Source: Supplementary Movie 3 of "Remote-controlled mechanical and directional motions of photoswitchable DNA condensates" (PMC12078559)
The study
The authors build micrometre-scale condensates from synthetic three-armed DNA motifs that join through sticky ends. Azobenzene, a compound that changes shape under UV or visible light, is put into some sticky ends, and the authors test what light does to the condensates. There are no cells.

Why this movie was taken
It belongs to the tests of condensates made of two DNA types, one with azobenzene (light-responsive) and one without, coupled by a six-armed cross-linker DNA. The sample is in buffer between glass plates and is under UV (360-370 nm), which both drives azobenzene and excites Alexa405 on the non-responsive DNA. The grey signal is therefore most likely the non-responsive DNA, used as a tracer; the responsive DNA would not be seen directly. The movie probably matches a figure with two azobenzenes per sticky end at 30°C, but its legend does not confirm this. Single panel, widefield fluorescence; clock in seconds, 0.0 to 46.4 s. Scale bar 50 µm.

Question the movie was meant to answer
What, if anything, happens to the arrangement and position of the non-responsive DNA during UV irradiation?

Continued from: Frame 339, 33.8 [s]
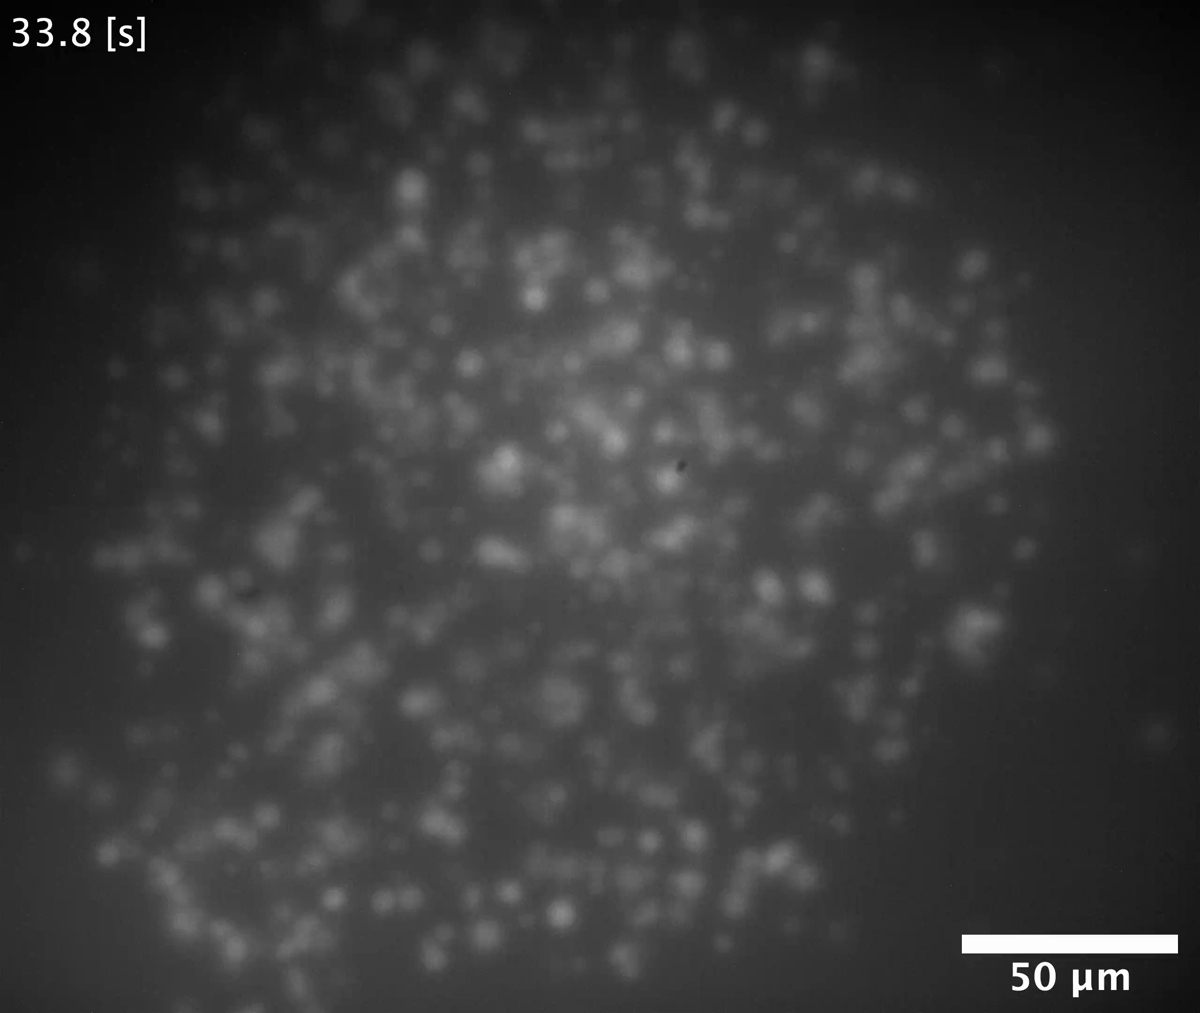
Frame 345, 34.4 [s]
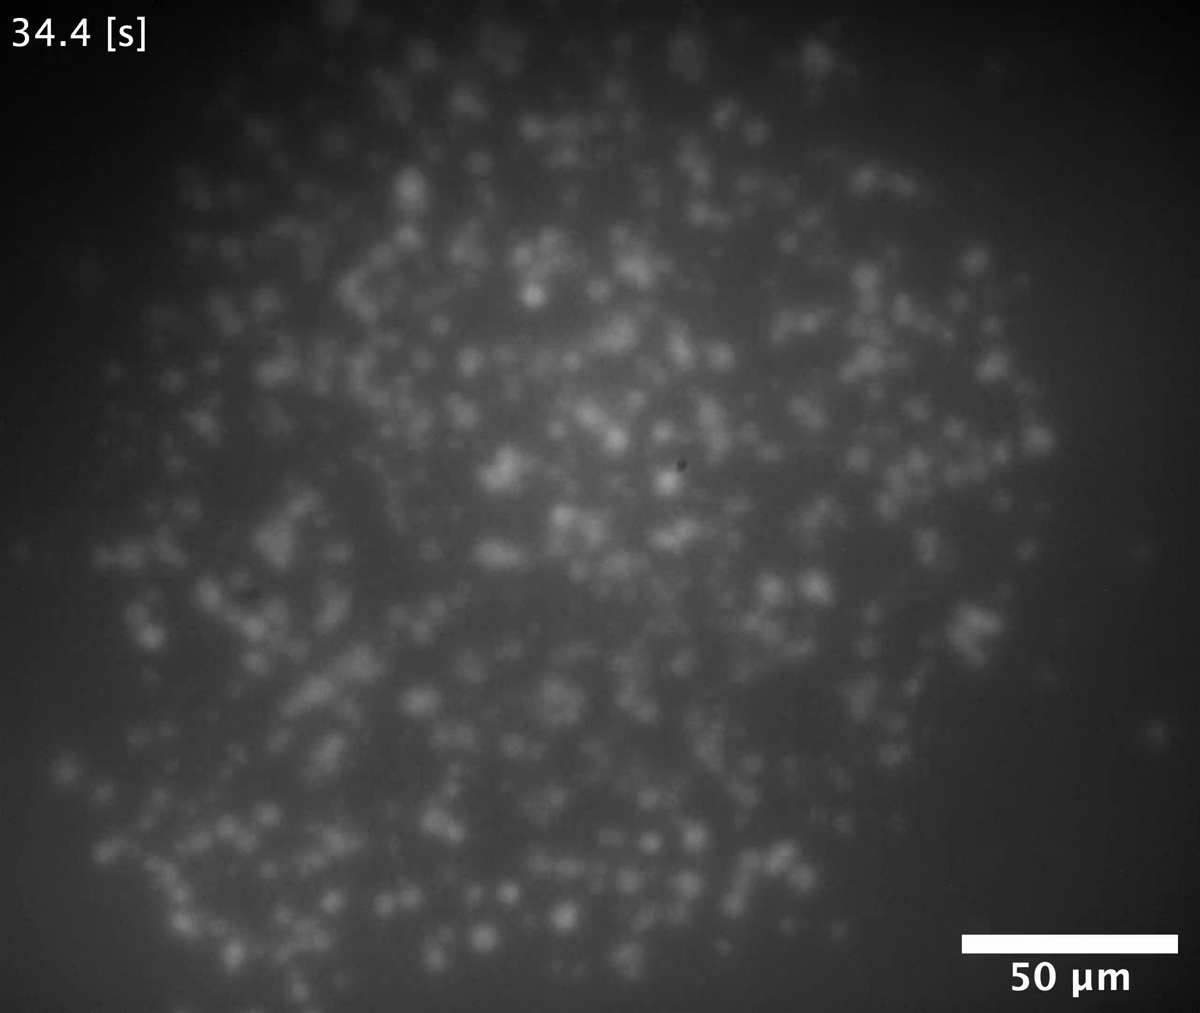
The coupled network shows little further spreading in this 0.6 s. Non-responsive clumps keep their neighbours, and most edge clumps shift by less than about 1 µm. At the recent rate of roughly 0.7 µm/s they should advance only about 0.4 µm, close to what thermal jiggling alone could produce, so the interval fits slow viscous yielding of the UV-loosened responsive DNA but cannot show whether it is stopping. There is no sudden release or recoil.

The mid-flank pair stays about 10-11 µm apart, so its recent separation does not measurably continue. One member looks dimmer and less round, and a streaky group farther out on that flank resolves into separate spots without its parts travelling apart. That points to a small change in focus, or slight turning of loose clusters, rather than bonds breaking. Compact clumps persist across the body, and the side piece keeps its gap, so there is still no sign that the non-responsive DNA is dissolving.

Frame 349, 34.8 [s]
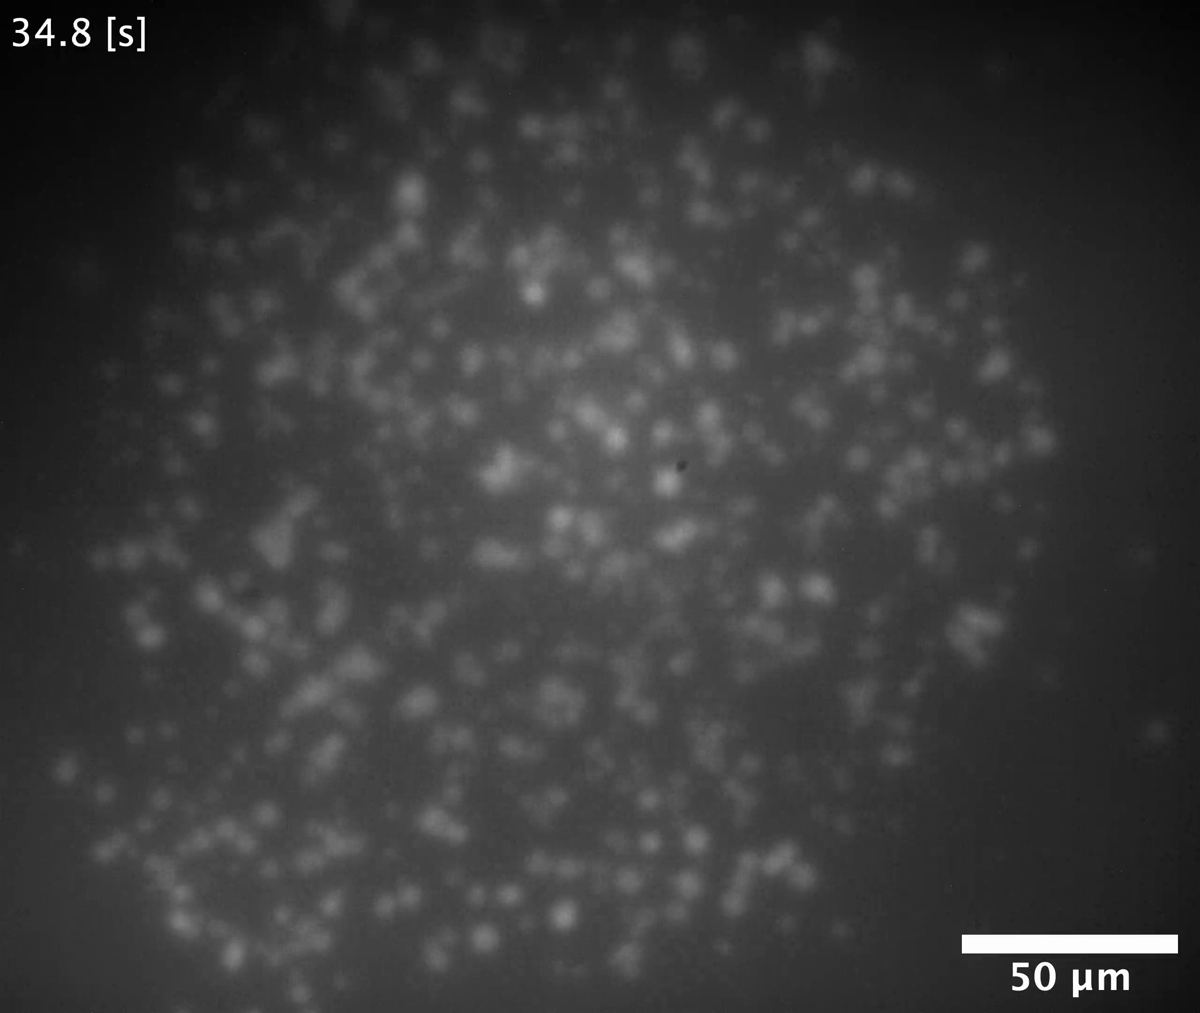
The coupled network is still nearly stationary on this timescale. Over 0.4 s the non-responsive clumps keep their neighbours, and most edge clumps shift by less than about 1 µm. At the recent spreading rate of roughly 0.7 µm/s, only about 0.3 µm is expected, which thermal jiggling would mask. The interval therefore fits slow viscous yielding of the UV-loosened responsive DNA but cannot show whether it has stopped. No sudden release or recoil occurs.

Near the core, a blurred group now shows two distinct spots side by side. With little outward movement of its parts, this is probably a slight turn of a loose cluster or a change in focus, rather than a link breaking. The mid-flank pair stays about 10-11 µm apart.

Clumps and haze brighten together and then dim again within the interval. Because bleaching cannot reverse this fast, lamp fluctuation is the better explanation for this change, and it gives no evidence that non-responsive DNA is dissolving.

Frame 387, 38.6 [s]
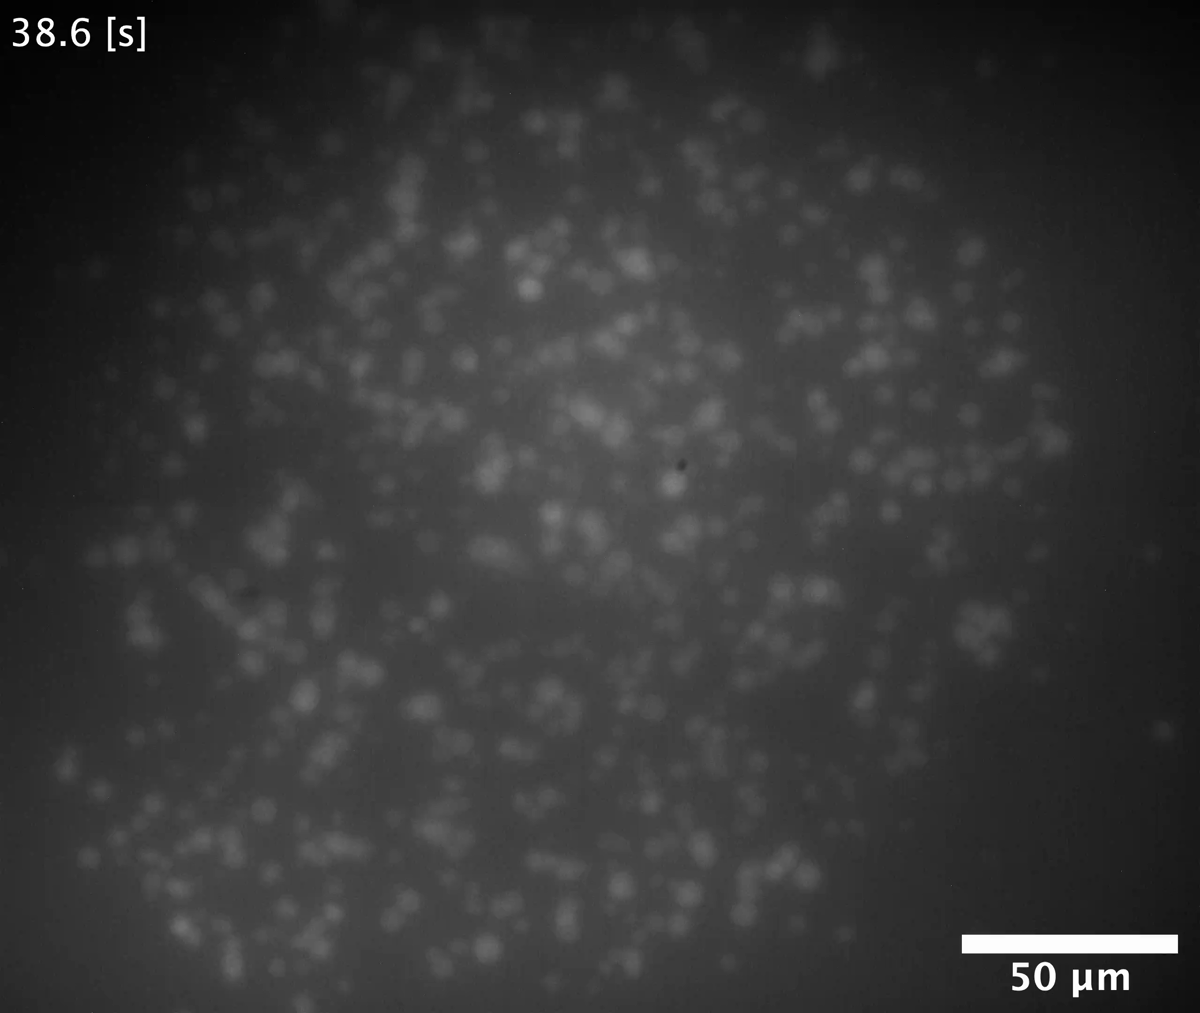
The coupled network is still yielding outward, but much more slowly: most edge clumps advance only about 0.5-2 µm in 3.8 s (roughly 0.3 µm/s, down from 0.7), widening the body by only about 1%, to around 225 µm. One pair of clumps either side of the core separates by about 4 µm, or 10%, but averaged over the central clumps the stretch is only about 3%, close to what jiggling could produce. Slow viscous flow of UV-loosened responsive DNA from the centre remains the likeliest explanation.

The mid-flank pair travels outward but closes from about 10.5 to 9 µm. Its earlier widening therefore probably reflected turning or jiggling as much as yielding between its members, and should not be counted as a broken link.

Clumps all over the body lose about a quarter of their contrast between about 35.4 and 37 s, while the haze hardly brightens, and the fall then largely stops. A change this sudden and this even, from core to every flank, is more like a focus shift than bleaching or steady release of non-responsive DNA, although a small loss cannot be excluded. Compact clumps persist where expected and none visibly dissolves. Most of the side piece shifts only about 1-2 µm.

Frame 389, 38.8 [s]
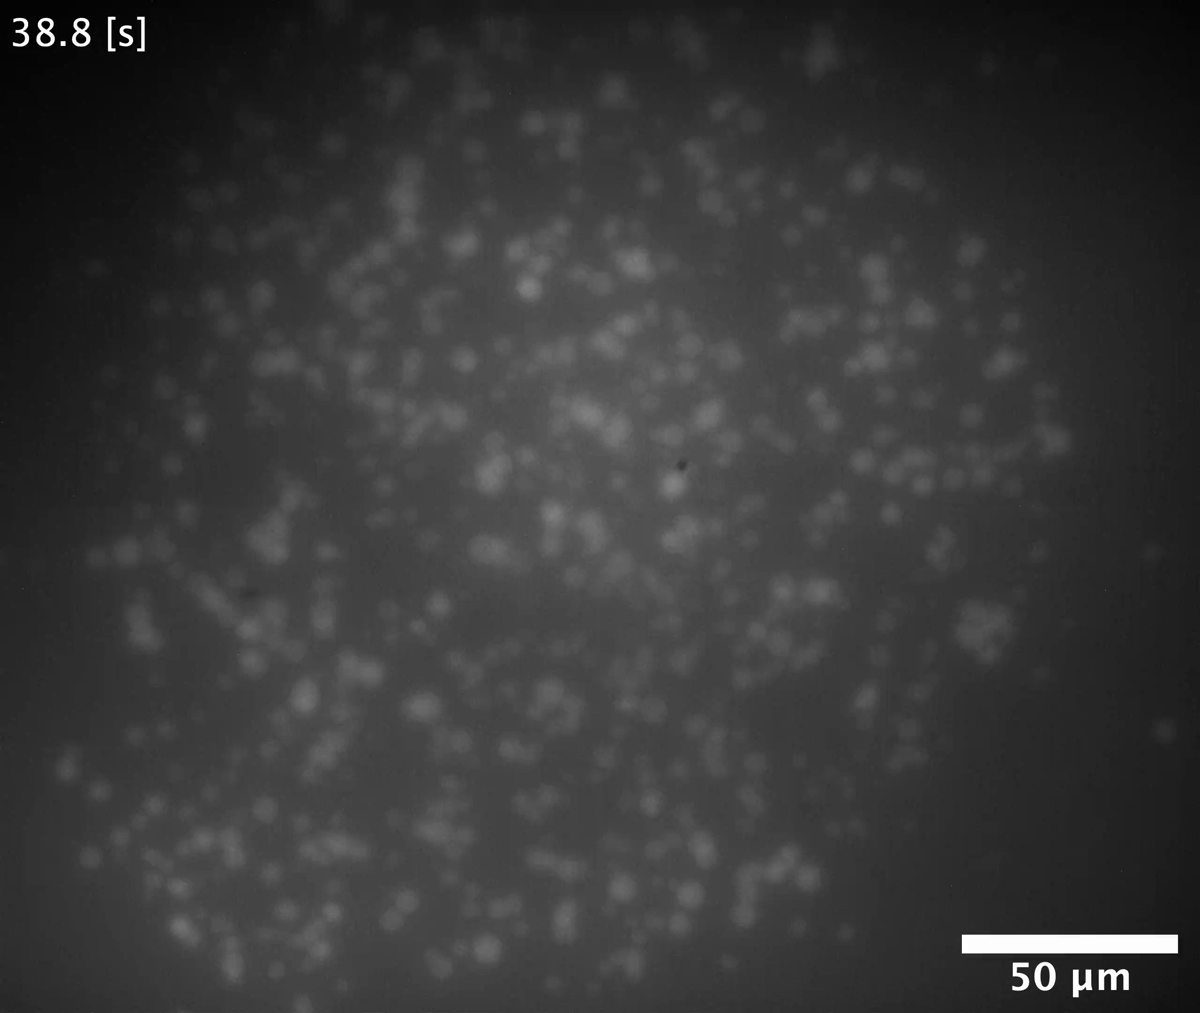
The coupled network shows no resolvable rearrangement over this 0.2 s. Non-responsive clumps keep their neighbours, and most shift by no more than about 0.5 µm. At the recent edge speed of roughly 0.3 µm/s less than 0.1 µm is expected, well within thermal jiggling, so the interval fits slow viscous yielding of the UV-loosened responsive DNA but cannot show whether spreading has stopped. No release or recoil occurs.

An elongated clump just below the core looks slightly more compact, and a few faint spots nearby are a little clearer, without their neighbours moving. Small turns or movement through focus explain this better than bonds forming or breaking. The ring-like cluster in the lower body and the compact clumps around it persist, and the earlier loss of clump contrast does not visibly continue. That neither supports nor excludes slow release of non-responsive DNA.

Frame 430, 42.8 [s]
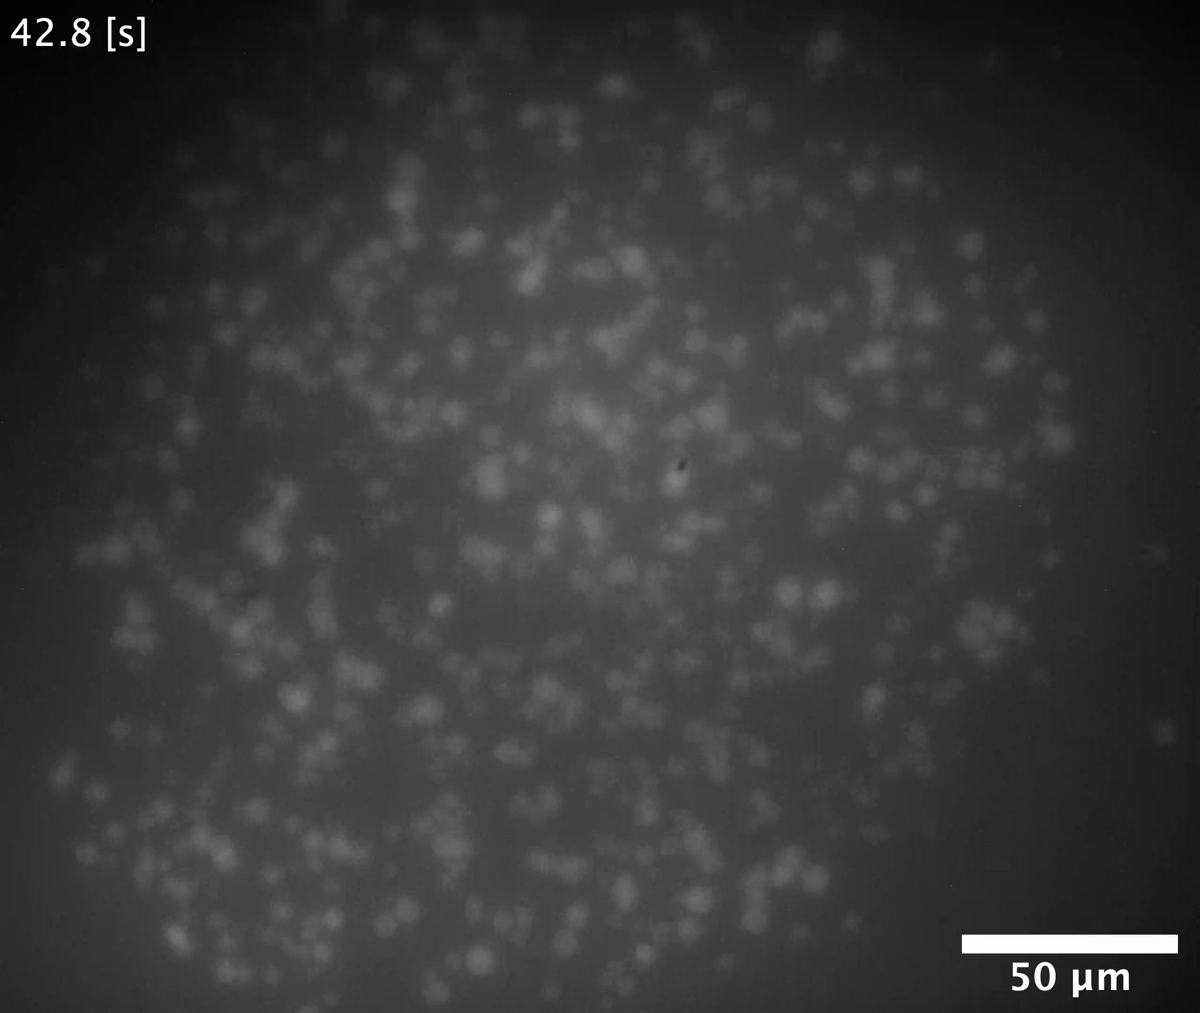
The coupled network creeps on at about the pace of the previous few seconds. Most edge clumps advance only about 0.5-2 µm in 4 s (roughly 0.3 µm/s), a few move farther, and one compact cluster on the flank hardly moves. Thermal jiggling alone could displace clumps this far, but most edge clumps on every flank shift outward, so a weak push persists. Clumps near the core separate by about 4% on average, no less than over the previous interval, so the centre is still slowly giving up UV-loosened responsive DNA.

Rearrangement is now mainly local. The strand on the flank looks more broken into separate clumps, and a lower-body cluster becomes elongated. A faint streak about 13 µm long appears beside the side piece from about 41.4 s and remains. It could be dim clumps drifting into line or into focus, or a drawn-out strand; the signal cannot distinguish these. Compact non-responsive clumps still persist, so their own bonds evidently hold.

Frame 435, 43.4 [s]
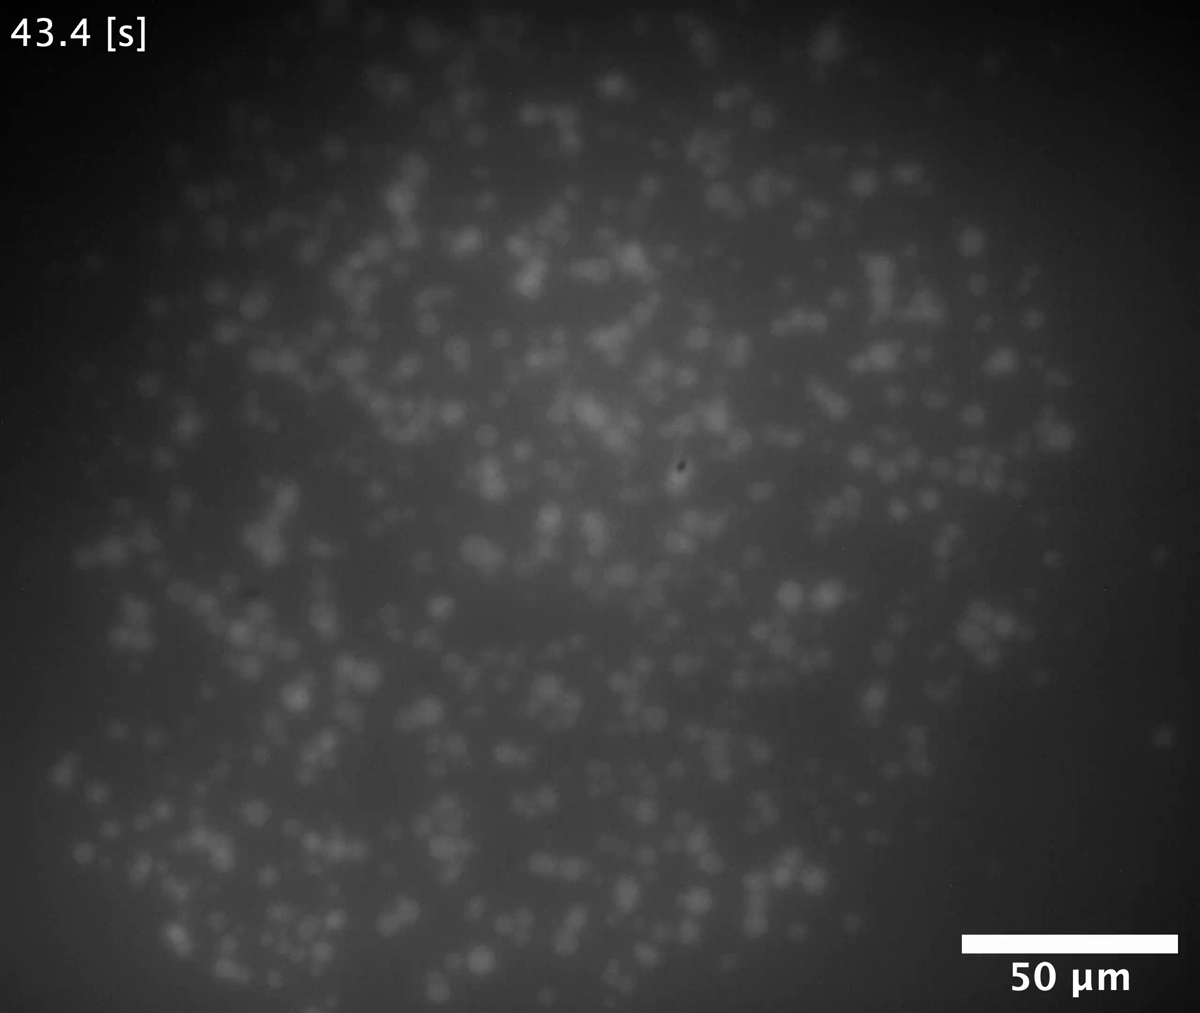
The coupled network shows hardly any resolvable spreading over this 0.6 s. Non-responsive clumps keep their neighbours, and most edge clumps move about 1 µm or less, with at most a slight outward bias of about 0.3 µm. At the recent 0.3 µm/s only about 0.2 µm of outward creep is expected, which thermal jiggling largely hides, so near-stalled viscous yielding fits and a complete stop cannot be excluded.

Several apparent clusters now look less continuous: one on the flank resolves into separate spots, and an elongated one in the lower body leaves a compact clump with a fainter tail. Their parts hardly travel and clumps elsewhere sharpen too, so a focus or image-quality change is likelier than bonds breaking. The faint streak beside the side piece is now hard to make out, which weakens the drawn-out strand reading in my last note; dim clumps briefly blurred into line fit better. Compact clumps persist, so the non-responsive DNA's own bonds still appear to hold.

